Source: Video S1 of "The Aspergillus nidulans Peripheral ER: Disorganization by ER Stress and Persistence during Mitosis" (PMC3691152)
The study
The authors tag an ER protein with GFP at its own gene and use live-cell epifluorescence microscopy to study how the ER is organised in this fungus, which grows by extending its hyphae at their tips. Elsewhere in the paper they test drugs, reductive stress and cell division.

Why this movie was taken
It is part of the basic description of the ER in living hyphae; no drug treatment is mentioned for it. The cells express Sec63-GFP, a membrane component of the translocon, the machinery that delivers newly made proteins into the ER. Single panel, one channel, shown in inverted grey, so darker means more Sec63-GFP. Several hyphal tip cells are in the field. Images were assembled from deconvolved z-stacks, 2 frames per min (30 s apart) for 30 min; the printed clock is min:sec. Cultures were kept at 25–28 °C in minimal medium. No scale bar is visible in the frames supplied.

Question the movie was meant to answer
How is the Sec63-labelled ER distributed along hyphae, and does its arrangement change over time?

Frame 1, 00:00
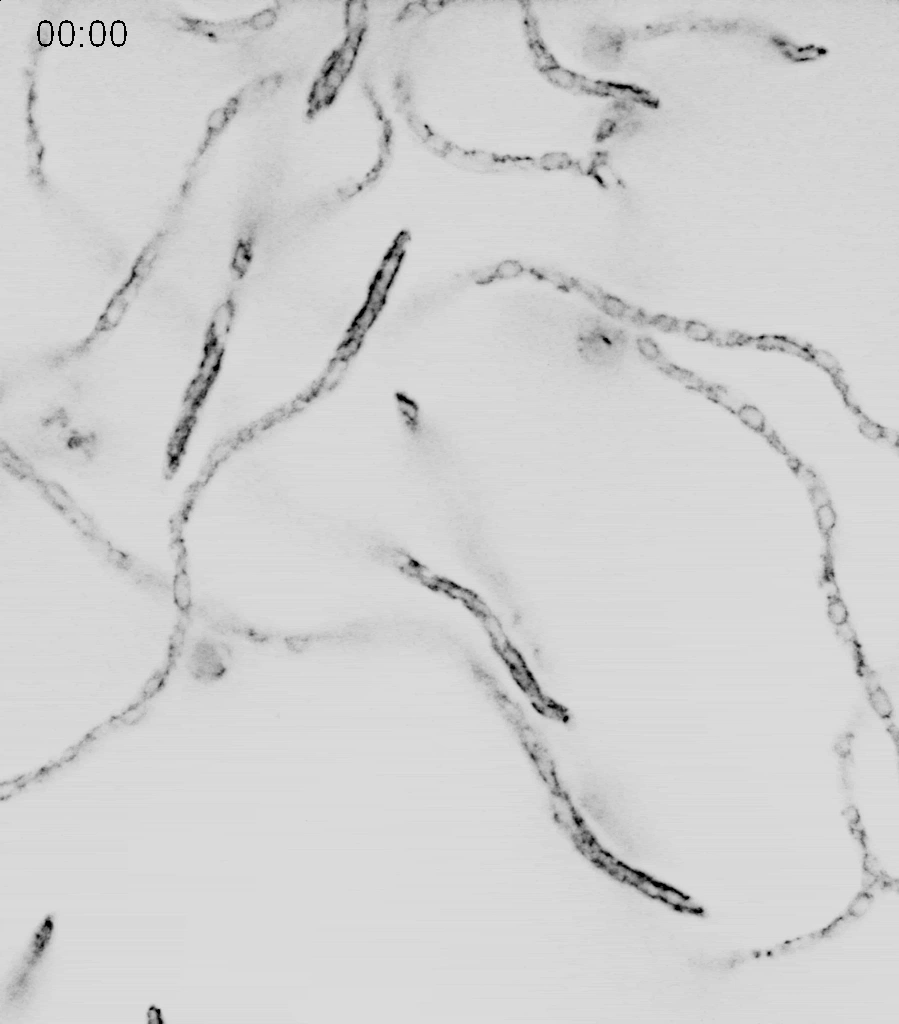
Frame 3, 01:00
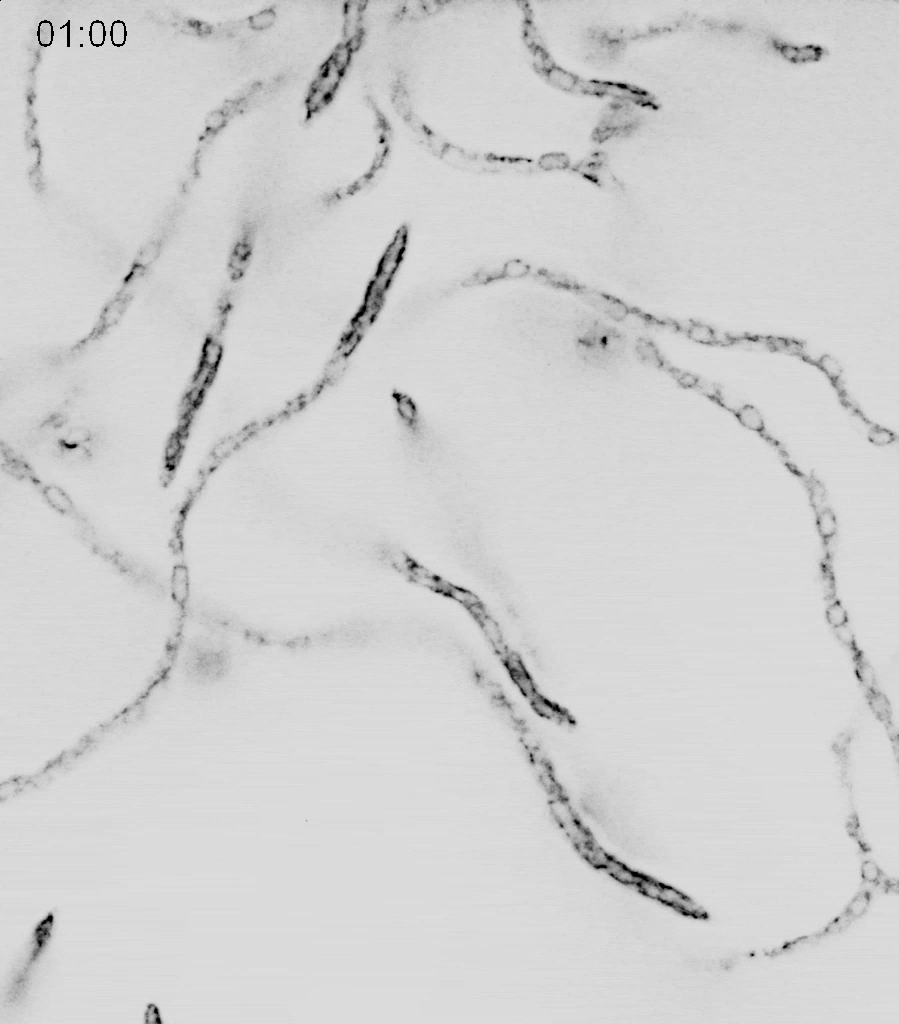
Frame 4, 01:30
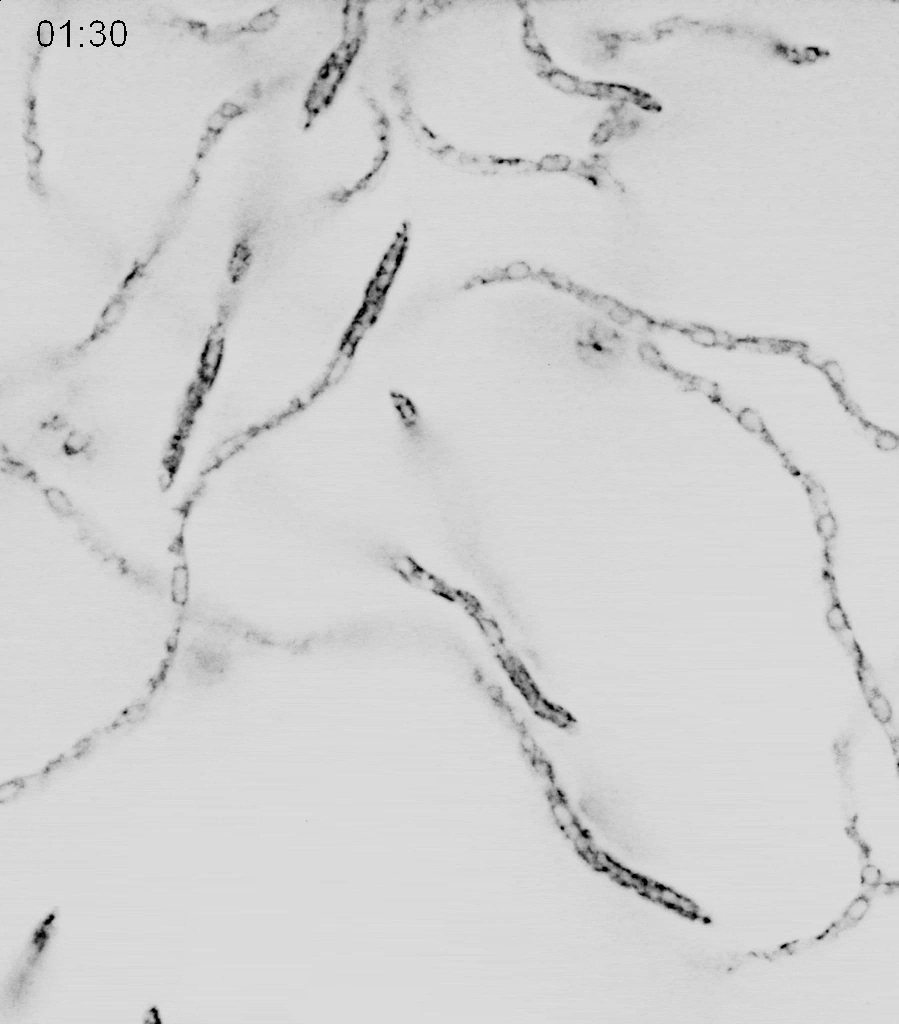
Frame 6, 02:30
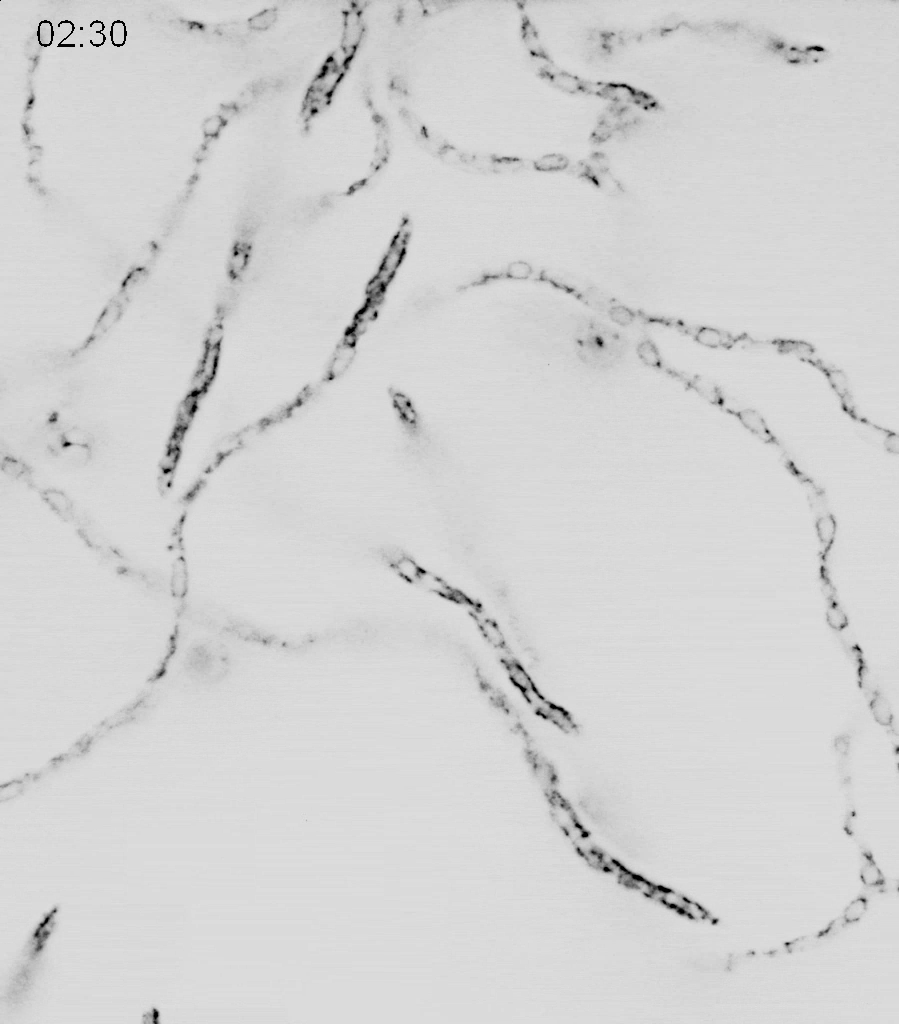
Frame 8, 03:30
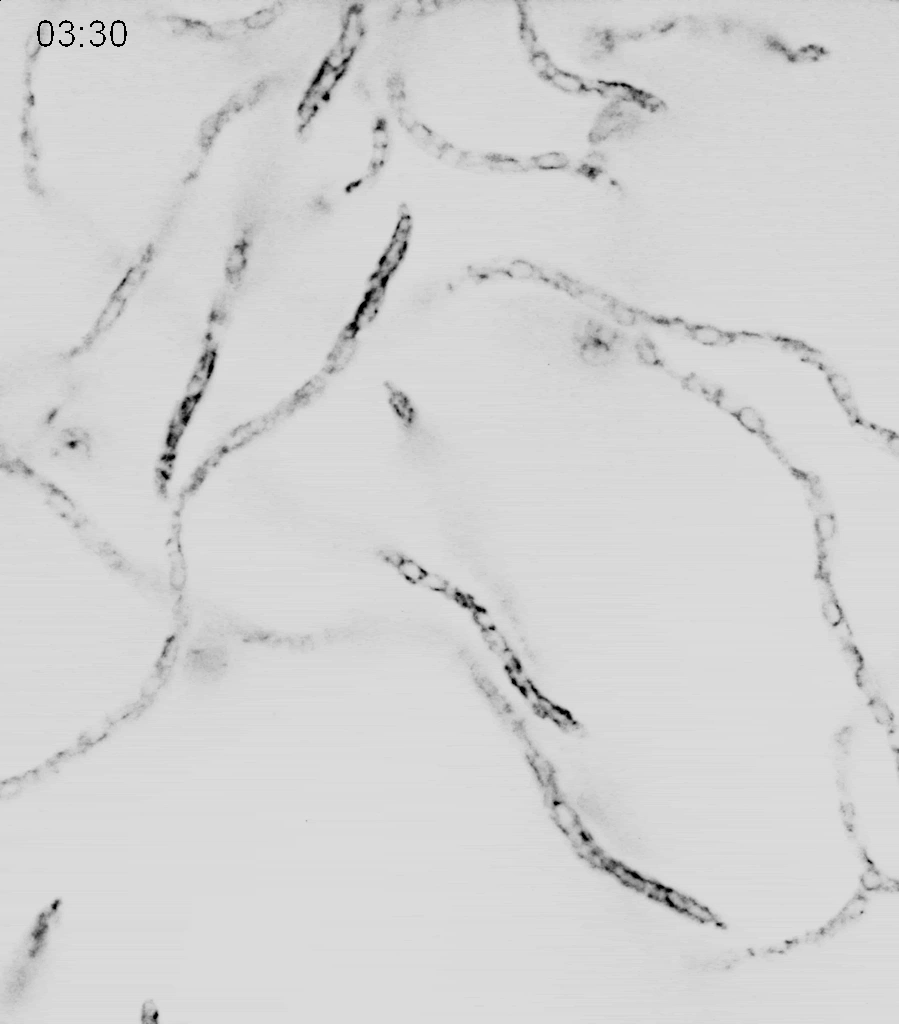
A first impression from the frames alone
A small tip reaches the flank of the curved hypha and loses its dense Sec63 signal. Frames: this short in-focus apex, with a blurred tail, starts as one of the densest ER spots, moves steadily toward the curved hypha, and reaches its flank around 19:30-22:00. From about 21:00 its signal fades to a faint streak that stays against the flank, and no end emerges clearly on the far side, while other growing tips stay dense. Known: filamentous fungi can form hyphal fusions. Inference: it may have arrested on contact and dispersed its apical ER, or begun fusing. The simpler alternative is that the apex slid above or below the curved hypha and only sparser subapical ER remains in focus.

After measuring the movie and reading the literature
A fungal tip stops beside another filament
One of eight growing filament tips measured stopped advancing in the image just short of a neighbouring filament's side and then lost about half of its bright tip membrane signal, but the flattened movie cannot tell whether it really halted or grew out of the imaged depth.

The test that would decide this, the depth of the apex, cannot be run: the movie is a maximum projection of deconvolved stacks. There is also no marker of wall or plasma membrane, so contact itself is inferred.

A. nidulans tips carry a dense cap of Sec63-labelled ER ending short of an ER-free dome (Fig 1). One oblique tip in Video S1 advances toward the flank of a curved hypha at 2.8 px/min until frame 37, then makes no forward progress for about ten minutes, 12-21 px from its neighbour's ER, roughly one dome. The signal of its last 30 px then falls by about half. The tip end loses 38%, the part behind 22%. This is 1 of 8 tips compared; the seven others change by -19% to +21% over the same frames, so bleaching is not the cause.

Two readings are nearly equal. The tip may have stalled and its ER gradient relaxed (46%). The gradient flattening and the lack of a dense cap over the neighbour favour this. Or the apex may have dived out of the imaged depth (45%). The hypha is tilted, its halo grows and its edges soften. Halo is not decisive, since another oblique tip doubles its halo without fading.

Several measurements go against a simple stall. Growth was already slowing before the encounter. A nearly stalled tip touching nothing keeps its signal. The front moves forward again in the last two frames and some signal returns. Three of three other tips in this movie that meet a hypha pass it and stay dense, as does the Video S3 tip, twice. Encounter alone does not collapse the cap. The reader's point that no end emerges is weak, because the apex would hardly have cleared the neighbour by the end.

Fusion is unlikely (4%): no visible opening or signal transfer, and a live-imaging study saw none in A. nidulans, although earlier detection is cited elsewhere.

The source text and the figures opened do not mention or show the event. The nearest opened work is N. crassa, where tips stopping in channels lose their apical vesicle marker. What would be new is one possible ER example beside another hypha. The cause and the mechanism are untested, and the original z-stack would settle it.

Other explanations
1) The apex dives above or below the curved hypha and leaves the imaged stack; sparser ER remains. About 45%. For: tilted hypha with a blurred base, rising halo, softer edges, 5 of 5 other encounters are passes, and a tip growing out of the far side of the stack would also lose distal signal most. Lack of an emerging end is weak evidence against: clearing the neighbour needs about 40 px, and 12 min at 1.7-2.8 px/min gives 20-34 px (inference). Against: the base, not the tip end, is the blurrier part (7.4 v 5-6 px), and no dense cap is seen over the neighbour.
2) Fusion beginning. About 4%. For: slight filling of the valley late. Against: no visible opening, continuity or signal transfer; no fusion seen in A. nidulans in PMC10522335.
3) Bleaching, light stress or display scaling. About 5%. Most tips slow, but 0 of 7 other moving tips lose comparable signal.

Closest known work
Nearest opened: PMC8092280. N. crassa hyphae that stop in narrow channels lose GFP-CHS-1 from the Spitzenkörper and the signal disperses in the tip. Same: arrest with loss of a polarised secretory marker. Differs: vesicle cargo, other fungus, channel; A. nidulans passed those channels. Left as new: a possible ER example beside another hypha, n = 1.
PMC10522335 (opened): no fusion seen in A. nidulans; fusion called rare in Aspergillus.
PMC5811552 (opened): infrequent cell fusion in A. oryzae, mainly conidial; cites earlier detection of cell fusion in A. nidulans.
PMC8546617 (opened): apical ER domains in growing Podospora; tip RTN1-GFP follows Spitzenkörper presence and growth; no hyphal contact in the passages read.
PMC4371639 (abstract only): Candida hyphae reorient on touch; no ER in the abstract.

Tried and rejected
Bleaching (other moving tips keep signal). Repeated frames (none). Far-side haze as a sign of passage: rises mostly before the plateau, not diagnostic. Halo as proof of defocus: G, D, H and J also gain halo without large core loss. Slow growth explaining the weak cap: J does not fade while stalled, so this argument from my first version was dropped. Patch drift correction: patches disagreed; distance to the flank was used. Tracker failures: target, B, C, F in a check and E, partly D, and I in a check discarded; a check replaced them.

